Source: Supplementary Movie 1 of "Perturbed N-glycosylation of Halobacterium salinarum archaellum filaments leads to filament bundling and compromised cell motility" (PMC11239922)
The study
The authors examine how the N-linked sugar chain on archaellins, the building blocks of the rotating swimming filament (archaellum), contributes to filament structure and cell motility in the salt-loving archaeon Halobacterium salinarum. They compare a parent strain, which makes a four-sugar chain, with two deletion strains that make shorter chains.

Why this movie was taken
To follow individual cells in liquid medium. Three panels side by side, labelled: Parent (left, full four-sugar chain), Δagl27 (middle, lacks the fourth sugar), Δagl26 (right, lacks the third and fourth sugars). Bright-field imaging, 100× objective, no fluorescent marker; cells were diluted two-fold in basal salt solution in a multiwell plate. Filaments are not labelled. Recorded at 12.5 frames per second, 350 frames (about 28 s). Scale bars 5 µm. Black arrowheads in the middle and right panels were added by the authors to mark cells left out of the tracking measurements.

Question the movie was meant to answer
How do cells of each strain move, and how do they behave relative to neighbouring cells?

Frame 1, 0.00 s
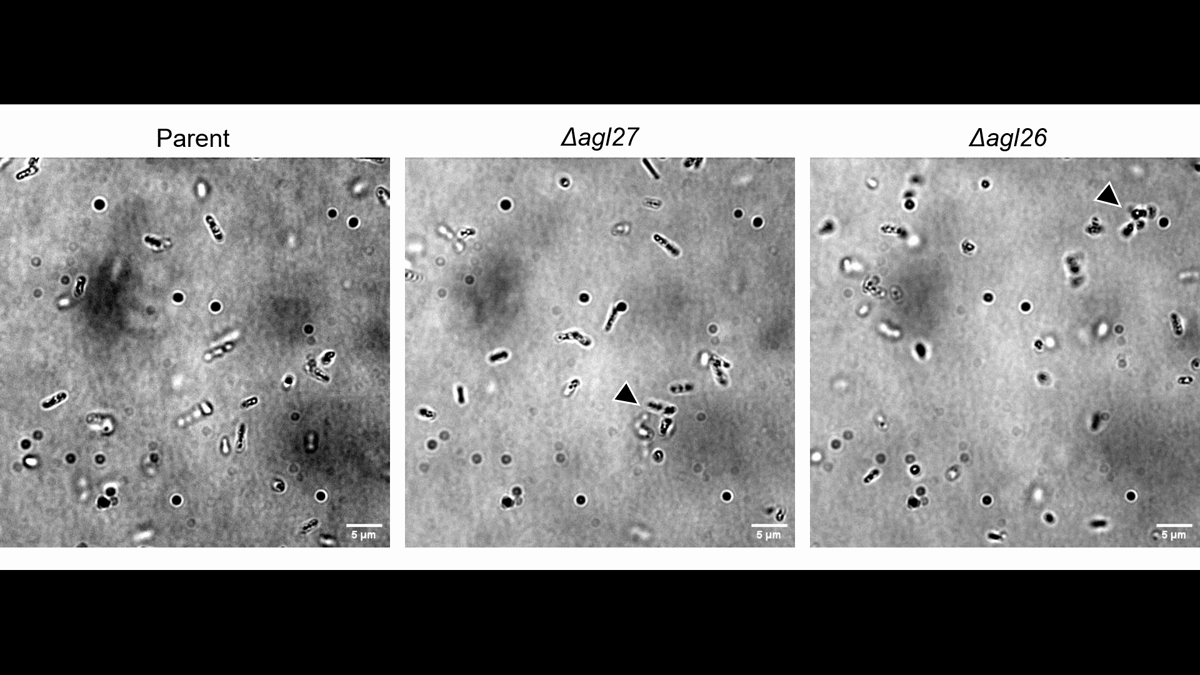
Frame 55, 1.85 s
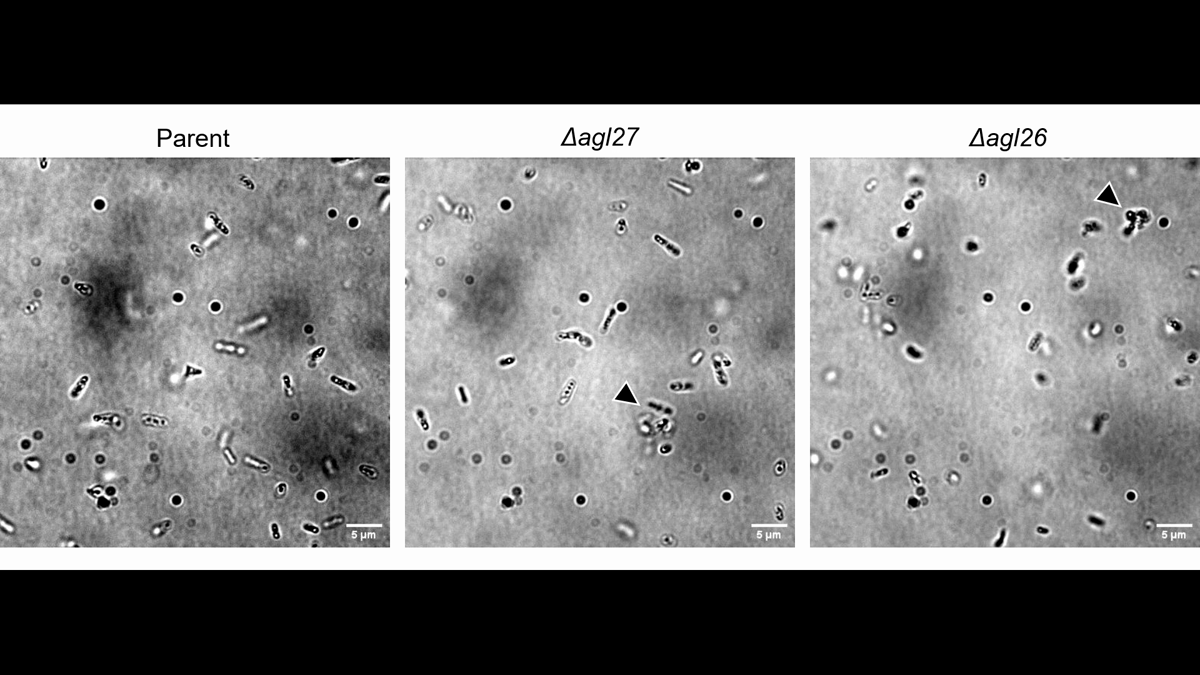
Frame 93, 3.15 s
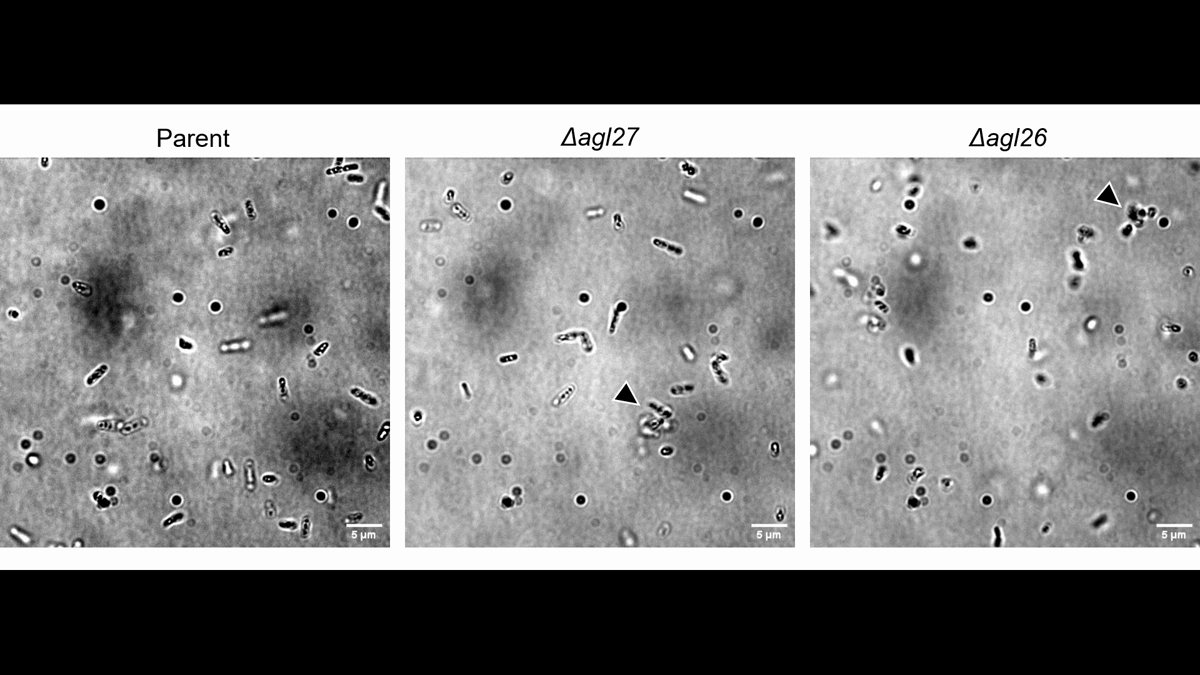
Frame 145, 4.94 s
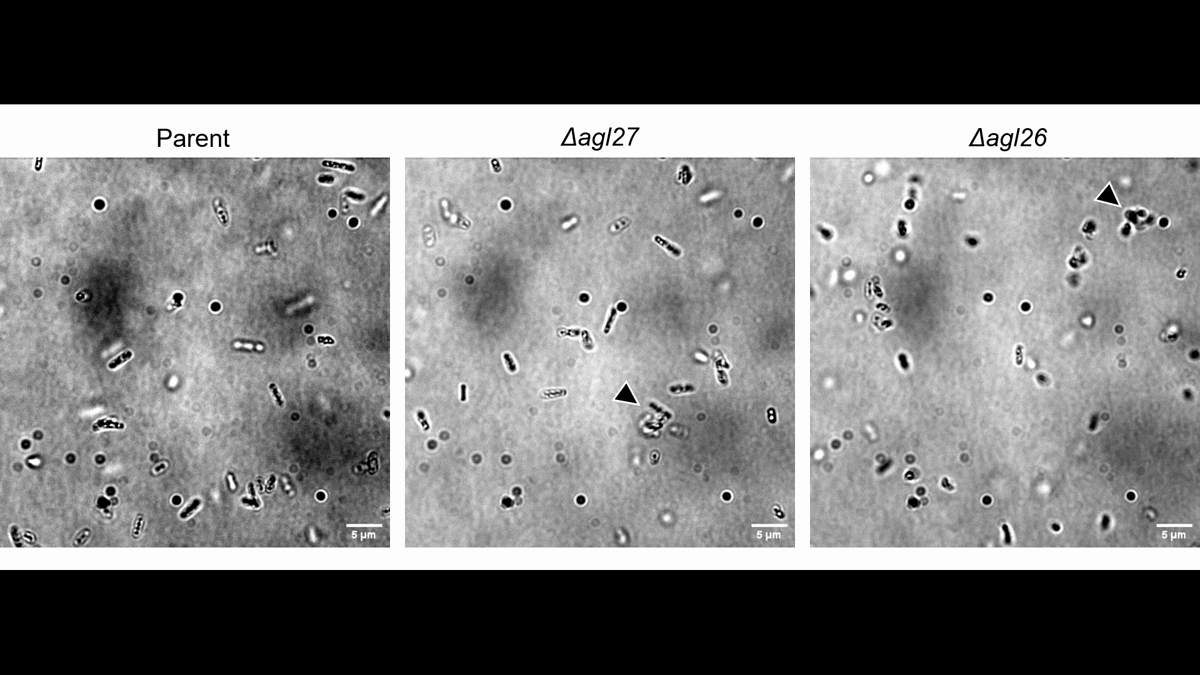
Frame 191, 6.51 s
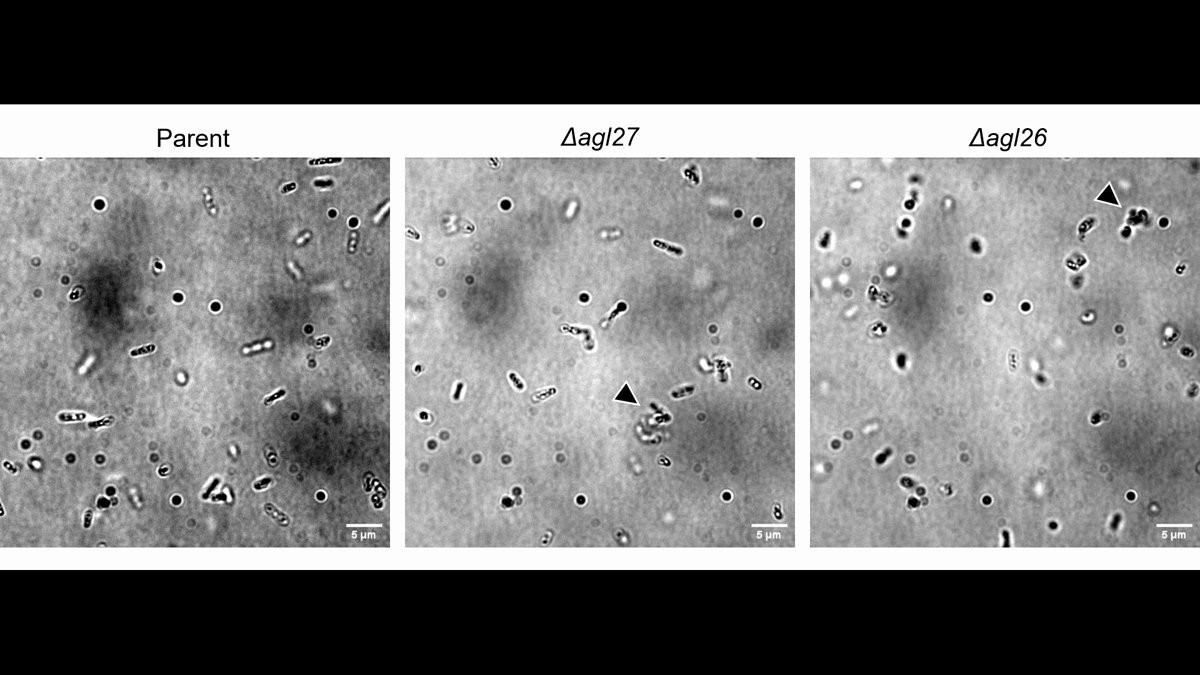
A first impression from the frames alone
Losing the fourth sugar seems to cut the share of swimmers more than their speed. Seen and measured in earlier notes: the fastest Δagl27 cells move at about 2.5-3 µm/s, near the parent's 3 µm/s, and one rod covers about 19 µm almost straight. Others in the same field barely move. Time spent above 2 µm/s is about 19% in the parent, 8% in Δagl27 and under 1% in Δagl26. Inference: each cell may either have a working set of filaments or not, for example depending on whether its filaments have bundled, instead of every filament being uniformly weaker. The background predicts a motility difference but not this form.

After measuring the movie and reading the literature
Fewer mutant cells swim, and somewhat slower
In the one field filmed per strain, salt-loving archaea lacking the last sugar on their swimming filaments have about a quarter of free-cell tracks swimming clearly, against nearly two thirds in the parent, and those swimmers keep most of their speed.

Limits first: there is one field per strain, filaments are unlabelled, and tracks are fragments of cells. Neither field-to-field spread nor cause could be tested.

Halobacterium swims with rotating filaments coated in four-sugar chains. The first reader proposed that losing the fourth sugar (Δagl27) leaves fewer swimmers rather than slower ones. With repeated frames removed, I tracked cells in all panels; the paths resemble the authors' Fig. 5a. Among tracks not stuck in place, 49 of 77 in the parent, 15 of 54 in Δagl27 and 1 of 70 in Δagl26 are clear swimmers. Time above 2 µm/s is 41%, 11% and 0.9%, stable across linking settings. The first reader's parent value, 19%, was too low.

Speed also falls, by 13-34% depending on the cutoff for a swimmer. Still, the share falls more. A model with fewer and slightly slower swimmers fits best, and slowing alone fits much worse; 8 of 54 Δagl27 tracks exceed 1.9 µm/s, where halved speeds predict under 2%. Against this, a KS test does not reject parent speeds scaled by half, and speeds form a continuum. Slow Δagl27 cells may still push weakly. So an on-or-off state of each cell is not established.

Δagl26 gives a cleaner result. After removing a small common drift, 69 of its 70 free tracks together behave as unpowered particles, with persistent speed below about 0.23 µm/s. A few faster tracks and the mixture fit leave room for weak swimming. This bears on the paper's statement that mean speeds are similar. My one-frame speeds come close to the printed ones, yet simulated diffusion alone gives 2.6 µm/s, and over two seconds the strains separate to 1.6, 0.66 and 0.49. I infer that the printed mutant speeds are largely jitter; the authors' formula was not found.

Bundling is a plausible cause: twisted filaments on 49% of Δagl27 cells against 6% of parent cells. It has not been linked to swimming in the same cells, as a reviewer noted. Partial reversion, proposed by the same group in 2021, would also yield a swimming minority, though only truncated chains were seen.

The paper plots the mixed Δagl27 paths but, in what I read, gives no swimmer count or diffusion control. Next: count swimmers over many fields, regrow swimmers separately, and image filaments in moving cells.

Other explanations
1. Uniform weakening only, about 15%. For: KS p=0.26 at 0.51, continuous speeds, intermediate Δagl27 tracks. Against: 12.8 units worse; excess fast tracks, 8/54.
2. Field choice or focus nearer the glass sets much of the size, about 25%. For: one field; stuck cells 8.6 per frame in Δagl27 v 0.2 in parent. Against: holds without stuck tracks, Fisher p=8e-5; Fig. 5b is skewed for Δagl27 (n=163; median about 0.07, mean 0.14, maximum about 0.77, read off plot). Not tested across fields.
3. Partial reversion of Δagl27, about 15%: proposed by the 2021 paper for its better motility than Δagl26. Against: only truncated chains seen by mass spectrometry. Not testable here.
4. Fewer filaments, about 10%: less archaellin in 2021, but bare cells 7.2% v 17.2% in parent.
5. Pauses in all cells: few switching tracks; slow switching open.
6. Tracking artefact, under 5%: stable across linkings, swimmers visible by eye.

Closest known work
Nearest: PMC11239922 (source, opened). Same movie; similar mean speeds and mixed Δagl27 paths. Left as new: the counted swimmer share, the cutoff-dependent speed loss, and a diffusion control for Δagl26 and for the printed speeds.
PMC8674786 (opened): soft-agar spread 4.23 mm parent, 3.7 Δvng1062G (agl27), 1.3 Δvng1066C (agl26); partial reversion suggested. Populations, not single cells.
PMC11980604 (opened): losing sulfates on these sugars barely affects motility, no bundling.
PMC7478972 (opened): haloarchaea tracked at 1.9-2.2 µm/s, with simulated non-motile cells.
PMC6591318, PMC4336324: abstracts only.

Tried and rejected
Withdrawn after testing: that Δagl27 non-swimmers only diffuse. Their persistent speed may reach 0.6 µm/s, and slow parent tracks look alike (0.41, up to 0.60). Also withdrawn: a fixed '15% slower', since it is cutoff-dependent. First detector replaced for merging cells. One-frame speed rejected: stuck cells score about 1.8 µm/s. Gaussian mixtures inconclusive. Could not be run: other fields, minutes-long tracking, filament imaging, Source Data. Fisher and bootstrap tests treat tracks as independent, so p-values are optimistic.

